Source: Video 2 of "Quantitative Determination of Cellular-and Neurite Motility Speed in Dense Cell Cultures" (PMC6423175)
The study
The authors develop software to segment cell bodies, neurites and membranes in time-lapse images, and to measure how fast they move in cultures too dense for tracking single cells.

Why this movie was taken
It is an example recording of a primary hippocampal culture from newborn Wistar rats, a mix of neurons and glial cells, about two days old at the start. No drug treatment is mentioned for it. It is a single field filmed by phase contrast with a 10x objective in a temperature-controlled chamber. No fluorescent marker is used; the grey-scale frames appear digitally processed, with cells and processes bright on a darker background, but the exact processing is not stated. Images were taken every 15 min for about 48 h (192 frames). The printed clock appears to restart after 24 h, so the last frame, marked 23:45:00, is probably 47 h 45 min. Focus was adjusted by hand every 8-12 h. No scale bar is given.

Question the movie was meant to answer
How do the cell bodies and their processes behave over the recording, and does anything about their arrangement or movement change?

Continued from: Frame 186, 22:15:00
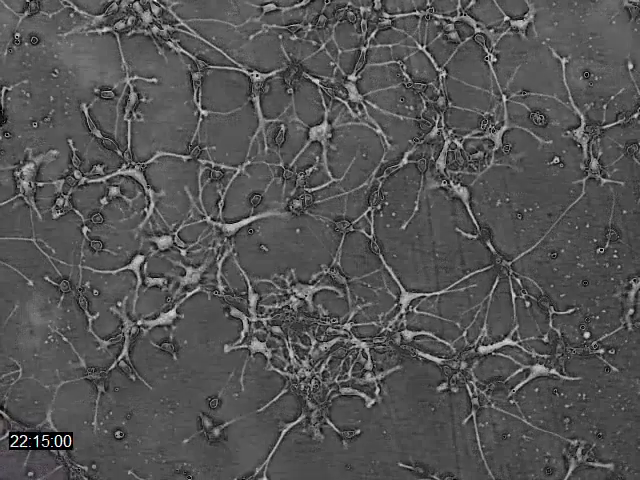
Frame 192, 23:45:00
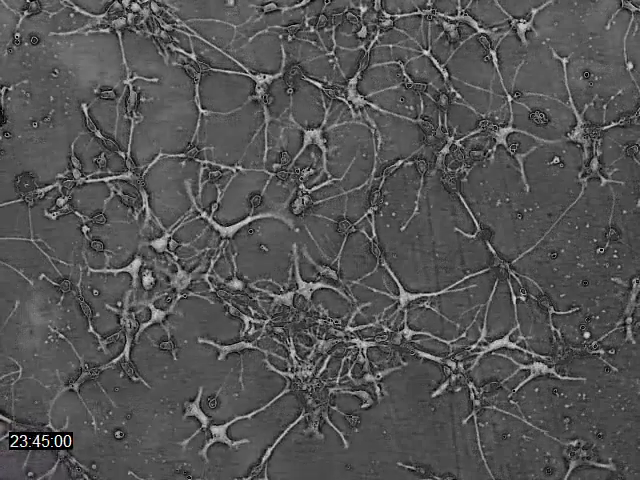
At the end of the recording (probably 47 h 45 min), the probable sister cells below the plexus have re-spread. By 22:30 the pair seen side by side at 22:15 is one spindle-shaped and one multipolar cell. Both grow arms while the strand to the plexus thickens, so the parent's connection is kept by one of them. They still touch at 23:45 but show a dark seam between them. Division is by far the best reading, since a single spread cell rounded up on open substrate and two emerged, though no chromosomes are seen.

Glia-like cells also push new processes into free space from the plexus's left side and upper rim. The left-edge vacuole-filled cell rounds into a dark disc by 22:30 and stays so without splitting; rounding for division is possible, but this is longer than most cells here stayed round, so my argument for motility over death is weaker.

Most neuronal nodes and strands persist, so the network endures while its motile cells keep exchanging anchors and multiplying, without visibly settling.

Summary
The culture behaves as two coupled populations: small, neuron-like somata and neurites form a slow scaffold, while motile, probably glial cells crawl over it, shift its anchors and multiply. At 0 h the network was patchy, with lone cells and open polygons in the plexus. By 5.5 h, thick cells were moving along strands while most small somata stayed put. From about 13 to 18 h the plexus compacted into a dense belt and its links straightened, consistent with actomyosin tension and neurite zippering, neither directly visible. From about 21 h, it loosened and re-attached. By 25.5-28 h, new links joined upper and lower-left groups, though several failed within hours. From about 30 to 46 h, glia-like cells repeatedly spread along strands, retracted and reversed. Throughout, thick-processed cells rounded into smooth discs and re-spread as two bodies within about an hour: at least ten probable divisions, from about 4.5 h to 46 h, with four between 21 and 24 h. Remodelling had not visibly settled at 47 h 45 min.

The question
Mostly answered. Cell bodies and processes remain active throughout, and their arrangement clearly changes: separate groups with open spaces (0 h) become a compact plexus (18 h), then a wider, more interconnected network. The area occupied by cells and processes rises from about 15% to 20% of the field. Motion differs by cell type, with glia-like cells travelling, reversing and dividing while most neuron-like somata shift little, apart from short slides along neurites. Average speed shows no sustained trend: the mean frame-to-frame displacement on cells and processes stays within about 0.9-1.1 pixels per 15 min. The typical (median) value edges up, but so does apparent motion between the cells, so crowding may explain it. Without markers, cell types, synapses and severing remain unproven.

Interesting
1. Moving cells seem to re-route neurites. Around 30 h, a neurite that had run to the plexus came to end on a re-spread cell above it. Glia may help choose early wiring routes. Confidence is moderate; labelled neurons and glia, glial depletion, and myosin inhibition or laser cutting of strands would test it.

2. Dividing cells are part of the wiring. Thick, branched cells sitting on nodes drop their processes, divide in place and send a sister along an existing strand, as at the upper node at 23.5 h, where one sister reached another neuronal group within about two hours. Glia in postnatal rat hippocampal cultures are known to proliferate while neurons do not (PMC8906639), so these divisions also mark which cells are not neurons. Not all compaction is mitosis: the bright ball at 25.5 h re-spread as one cell. Confidence is fairly good for division in sparse places and moderate inside the plexus; a live chromatin label, or blocking proliferation, would test both the divisions and their effect on links.

3. Neuron-like somata slide toward anchored contacts, as after the process met the vertical strand at 18 h. This could reflect contact-guided somal translocation or passive pulling. Confidence is low to moderate; nuclear and microtubule imaging, with dynein or myosin inhibition, could separate them.

